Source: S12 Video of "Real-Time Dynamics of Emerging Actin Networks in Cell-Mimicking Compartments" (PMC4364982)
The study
The authors confine purified actin filaments in flow-free, cell-sized microfluidic chambers (0.5 µm high, 5–30 µm wide). They add and then remove bundling agents (Mg2+ ions, PEG or filamin) by diffusion from a neighbouring channel, and film how the actin is organised. No living cells are involved.

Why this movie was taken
It is the removal step for short filaments bundled with filamin. Rabbit muscle actin (3 µM, about one in eleven monomers labelled with Atto488) was kept to about 1 µm filament length with gelsolin and bundled with turkey filamin (filamin:actin 0.1). The channel was then switched to the actin solution without filamin. Epifluorescence, one circular chamber; brightness reports labelled actin, and brighter structures hold more filaments. Playback is stated as 600x real time; frame interval and total duration are not given. Scale bar 2 µm. The movie was identified from its caption and file order; no condition is printed in the frames.

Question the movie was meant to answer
What happens, if anything, to filamin-bundled short actin filaments once filamin is removed from the surrounding solution?

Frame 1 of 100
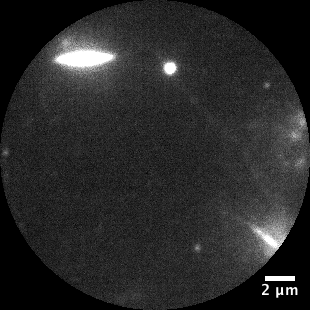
The system is a purified actin network in a flat chamber about 20 µm across, where short filaments are held together only by filamin. Filamin is a flexible dimer with an actin-binding site at each end, so it can bridge neighbouring filaments. Each bond normally lets go and rebinds, and a bundle lasts because many bonds share the load and free filamin replaces what is lost. Gelsolin severs filaments and caps their barbed ends, keeping them near 1 µm. The experiment takes filamin out of the surrounding solution by diffusion, without flow, and asks whether the bundles then come apart.

For now the actin is still strongly condensed. Most of the label sits in a tapered spindle about 4 µm long, several filament lengths, so it must contain many overlapping filaments, probably aligned along its axis. In other work, filamin-linked short filaments form such spindles as liquid-crystal-like droplets, called tactoids. A compact round cluster lies nearby, and a thinner bundle meets the chamber wall amid a diffuse haze of actin. The rest of the chamber is dim, so little actin is free there. The spindle's core is saturated, so early filament loss could go unseen. One frame cannot tell whether filamin has begun to leave.

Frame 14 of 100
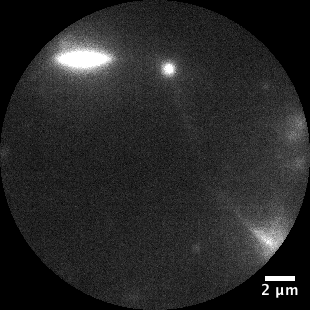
The large actin assemblies still hold together, so filamin crosslinks evidently remain in the spindle, which keeps its length of about 4 µm. Between the round cluster and the wall bundle, faint flexible actin strands bend and swing. In several early frames they join into what looks like one line about 10 µm long, but in others they are plainly two: one hangs from the cluster and ends free in the chamber, while the wall bundle's own strand once turns away toward the chamber centre. They have moved close together again by the end of the interval. These are therefore probably two anchored strands that meet by chance as they bend thermally, each several filament lengths long and so built from short filaments overlapped and linked in series.

The wall bundle loses its sharp, bright core to a broader haze, as it would if filaments were loosening. Thin structures should fail first, since few crosslinks hold each overlap. However, the round cluster, spindle edge and isolated small spots soften steadily at the same time, which points to focus drift. Filamin loss is therefore possible but not shown, and clear dissolution has not begun.

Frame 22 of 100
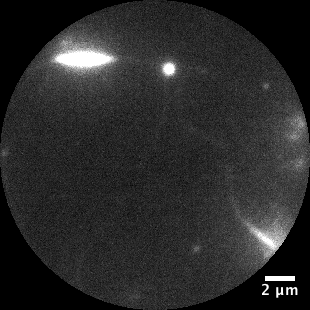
The actin bundles remain crosslinked, with no net dissolution over this interval. The wall bundle regains a narrow, bright core at the same moment as the round cluster and isolated spots sharpen, so its earlier haze was mostly defocus, not loosening filaments. The spindle also keeps its length and pointed ends, though its saturated core could still hide some filament loss.

The thin strands are the mobile part. The cluster's strand ends free in most of these frames, short of the wall bundle's strand, and its direction changes from frame to frame without a steady trend, as expected for thermal bending of a slender chain held at one end. In several frames the cluster carries two such strands, one hanging straight toward the chamber centre and one bowing outward toward the wall bundle's strand, which itself now curves more steeply. A short wisp also points sideways from the cluster. Enough filamin evidently stays bound to hold these few-filament strands, either because little has left the chamber or because multiple bonds slow its release.

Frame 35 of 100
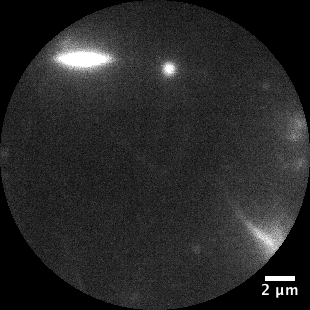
The large actin assemblies are still held by filamin, but the spindle is becoming slimmer. It keeps its place, pointed ends and length of about 4 µm, yet its bright outline is now about a tenth narrower than when the image was equally blurred around frame 14. The round cluster and isolated spots are no dimmer than they were then, so general bleaching does not explain it well. Filaments may be leaving the spindle's flanks or packing more tightly as filamin goes, although a difference in focal height remains possible. The wall bundle again broadens into a haze, but isolated spots blur with it, so this is mostly defocus.

The cluster's slender strands keep fluctuating. Midway through the interval one bows out until its end comes close to the wall bundle's strand, then falls back. By the end, a very faint segment lies nearer the chamber centre, perhaps the second hanging strand or a separate chain. A short strand has also become visible on the far wall of the chamber, away from the other assemblies, and stays there while it sways. Thick assemblies probably persist because a filamin that unbinds can quickly rebind among their dense filaments.

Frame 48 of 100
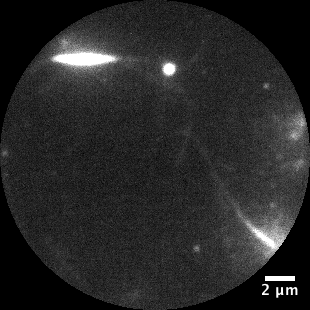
The actin assemblies remain crosslinked, but the spindle comes back into focus slimmer than it began. Its outline is about a quarter narrower than in frame 1 (roughly 1.2 µm across instead of 1.6 µm), although isolated spots are now about as sharp and bright as they were then, while its length is slightly over 4 µm. The round cluster and wall bundle fully regain their bright cores, so the change is particular to the spindle. It may have lost filaments from its flanks or tightened along its axis, and its saturated core prevents telling these apart.

Sharper focus shows that the assemblies carry a loose set of strands. The round cluster looks like a hub: a faint strand spans the gap to the spindle's tip, a short wisp points away on the other side, and two slender strands about 5 µm long hang toward the chamber centre. For much of the interval these hanging strands end short of the wall bundle's own tapering strand. They swing together and apart, as expected from thermal bending, and by the end they meet or overlap the wall strand. That could be new crosslinking by remaining filamin, or simply crossing. Even strands held by few bonds persist, which argues against rapid dissolution.

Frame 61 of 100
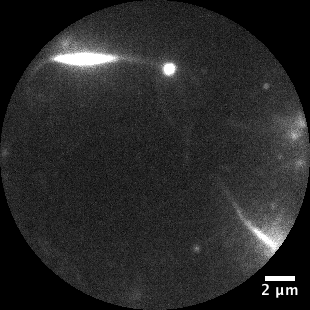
The actin network remains crosslinked, and the spindle's tips are gaining visible strands. The strand from the spindle's tip toward the cluster grows clearly brighter through the interval, and a curved tail emerges from its other tip, follows the wall and sometimes kinks inward at its end. Isolated spots do not sharpen or brighten meanwhile, so better focus does not explain this. Filaments are probably gathering or extending there, either drawn from the spindle or captured from solution by retained filamin. The spindle's width and length are otherwise steady, and the wall bundle persists, so its earlier slimming has stopped.

The hanging strands separate from the wall bundle's strand soon after their apparent contact, so that meeting was a crossing or a brief link, not stable crosslinking. They also swing against each other, overlapping at times as one clearer strand, then dividing again. The wisp on the cluster's far side flips between pointing outward toward the nearby wall and lying sideways. Just after the interval begins, another strand briefly reaches from the patch of wall spots to the tip of the wall bundle's strand. All this fits free-ended chains bending thermally while anchored at one end.

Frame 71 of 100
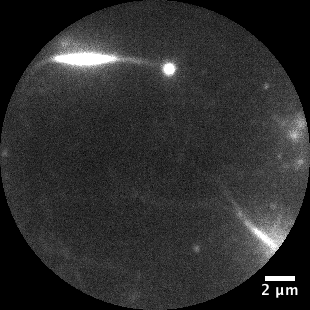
Actin is increasing throughout the chamber while the large assemblies stay bundled. The diffuse signal in open regions rises by roughly a tenth over the interval, and more slender strands appear. The spindle does not narrow during this rise, and isolated spots do not brighten, so neither visible shrinkage of the spindle nor a brighter lamp accounts for it well. Actin diffusing in from the channel, whose solution still contains it, is the likely source, though release from bundles and out-of-focus light above the chamber remain possible.

The strand between spindle and round cluster keeps brightening, to about one and a half times its strength at the start, and now reaches the cluster more clearly, so filaments probably are gathering there. The cluster's hanging strand nearly meets the wall bundle's strand again, then separates. New faint strands show up elsewhere: one curves inward beneath the bridge in one frame, others rise from the far wall, and in the last two frames one about 6 µm long runs from beside the wall bundle's strand toward the chamber centre. They are too long for single 1 µm filaments, so they are probably linked chains, or filaments that escaped length control. With focus steady in a chamber only 0.5 µm deep, the appearance of so many is unlikely to be just motion into focus.

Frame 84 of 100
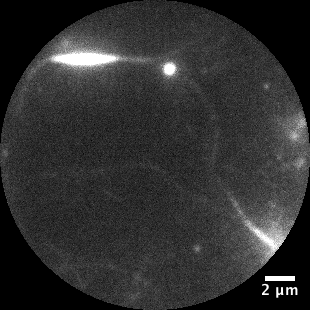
The big actin assemblies stay bundled while actin keeps accumulating between them as haze and very thin strands. The diffuse signal rises by about another tenth. The spindle's saturated core remains just over 4 µm long and no narrower, and neither the round cluster nor the wall bundle shows lasting loss, so filamin crosslinks probably still hold them.

A central strand is seen in nearly every frame. One end stays beside the wall bundle's strand while the rest sweeps the chamber, bowing first one way and then the other, so it is probably anchored there. By the end it spans roughly 11 µm, and another strand arcs from the cluster almost to the wall bundle's strand. Such wide bending fits one or a few filaments across at each point, since the persistence length of single actin filaments is about 9–11 µm (PMC3989245). They may be filamin-linked chains or filaments that escaped length control. Several strands also radiate from the far wall and a spot on it, sometimes crossing the central strand.

The spindle's outer tail lengthens along the chamber wall that confines it. The strand at its other tip now seems at times to pass beside the cluster, so a fixed bridge is uncertain. The growing number of strands at steady focus suggests a real gain of filaments in the open space, captured from solution or released from bundles, rather than motion into focus.

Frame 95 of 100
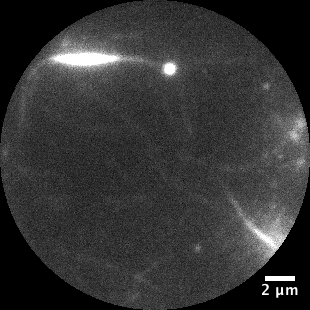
The large actin assemblies remain bundled almost to the end of the movie, so filamin removal, however complete it is here, has not dissolved them. The spindle keeps its length and width, and the round cluster and wall bundle persist, while the diffuse actin around them goes on rising slightly.

The new activity is at the patch of small actin spots on the wall, which anchors a clear strand. This strand, about 7 µm long, first points toward the chamber centre, then swings round until it arcs to the tip of the wall bundle's strand. It stays in contact or close for about six frames, longer than earlier meetings, but by the end only a faint inward-pointing segment remains, so any link was temporary. The central strand keeps its end beside the wall bundle's strand through most of the interval, so some junctions do last. The cluster's strand hangs short, as a free-ended chain would, and the spindle's tip strand now bends back toward the cluster.

Anchored strands swinging this way explain much of the moment-to-moment appearing and disappearing, but not the overall gain in strands. Probably many rebinding filamin bonds hold the thick bundles, though slow filamin loss or inner thinning hidden by saturation remains possible.

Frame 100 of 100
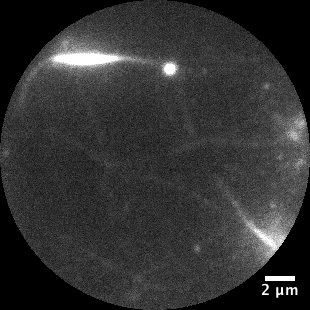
The filamin-bundled actin is still assembled when the movie ends: the spindle's bright core remains just over 4 µm long, with extended strands at both tips, and the round cluster and wall bundle persist. The strand anchored at the patch of wall spots sweeps past the tip of the wall bundle's strand, bends along its inner side, fades, and finally appears to lie nearly straight toward the chamber centre, about 8 µm long, close to the end of the cluster's hanging strand. Its repeated passes without lasting attachment fit thermal bending with little new crosslinking.

The spindle's tip strand also shifts between passing beside the cluster and bending to it, which favours a loose end over a fixed bridge. Slender strands now cross much of the chamber, in a diffuse actin signal clearly higher than at the start.

So filamin removal has not dissolved the assemblies here, although the spindle is slimmer than it began. Probably, filamin held by many bonds among dense filaments rebinds before it can escape. The added haze and strands show that actin in the open space increased, but not whether it came from the bundles or from the channel. The filamin itself is unlabelled, so incomplete washout, or dissolution slower than this recording, cannot be excluded.

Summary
Filamin dimers bridge short, gelsolin-capped actin filaments, so a bundle lasts while enough of its many bonds stay closed or rebind. Filamin in the channel is withdrawn by diffusion, without flow. No clock is shown, so times are frame numbers.

At frame 1 the actin is condensed into a spindle about 4 µm long, a round cluster and a wall bundle. All three persist to frame 100. Softening around frames 14 and 35 recovered with focus (about 18 and 36), so the fading of cluster and wall bundle was not filament loss.

The spindle does change. Between frames 1 and 36–48 its bright outline narrows by about a quarter, from roughly 1.6 to 1.2 µm, although isolated spots are about equally sharp; part of this is already present at frame 35 compared with equally blurred frame 14. It then stays constant in width to the end, while strands at both tips brighten and lengthen.

From about frame 60 the diffuse actin signal rises everywhere in the chamber, by about 40% as displayed at frame 100, and slender strands multiply at steady focus. They bend through the chamber, apparently thermally. Most contacts between them are brief, but one strand keeps an end beside the wall bundle through most of frames 70–98.

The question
The movie answers it partly. After the switch, the filamin-bundled actin does not dissolve: spindle, cluster and wall bundle are all present in frames 1, 22, 61, 84 and 100. In the authors' other removal films, PEG-bundled short filaments (S11) disperse completely into loose filaments, while a filamin-bundled network (S6) thins and dims but also keeps its bundles. Here the early slimming of the spindle could be limited filament loss or tighter packing, but the saturated core prevents measuring its actin content. The later haze and strands could be actin released from bundles, yet the spindle does not narrow while they rise, so actin arriving from the channel is at least as likely. Rebinding among dense filaments could retain filamin, but filamin is unlabelled, so its departure is unverified. The real duration is not shown, and there is no matched chamber with filamin maintained over the same period; in the formation film (S9), with filamin present, a spindle only thickened. Slower dissolution remains possible.

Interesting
1. The spindle slims by about a quarter in the first half, then stops (frames 1, 14, 35, 48, 100), while the cluster does not. Weakly held filaments at its flanks might leave first, or filaments might pack or slide along its axis. My confidence in the narrowing is moderate, since its focal height could differ from the spots', and low in the cause. Unsaturated confocal imaging, with sparse single-filament labelling, would separate sliding, gain and loss.

2. Diffuse actin and free strands increase together after about frame 60 without visible shrinkage of any assembly. I am confident of the rise, not of its source. Differently coloured actin in the channel and the chamber would tell inflow from release.

3. Strands up to roughly 11 µm long occur in actin meant to be 1 µm long (frames 84, 100). I am confident of their length, but not whether they are linked chains or long filaments. Perhaps actin elongates where gelsolin is lacking. Sparse two-colour filaments, and varying gelsolin, would test this.

4. The spindle and round cluster stay about 3 µm apart without fusing, although a strand from the spindle reaches or passes the cluster. They may be stuck to a surface or be gel-like inside. The lack of fusion is clear; the cause is a guess. Photobleaching recovery and changed surface passivation would distinguish these.

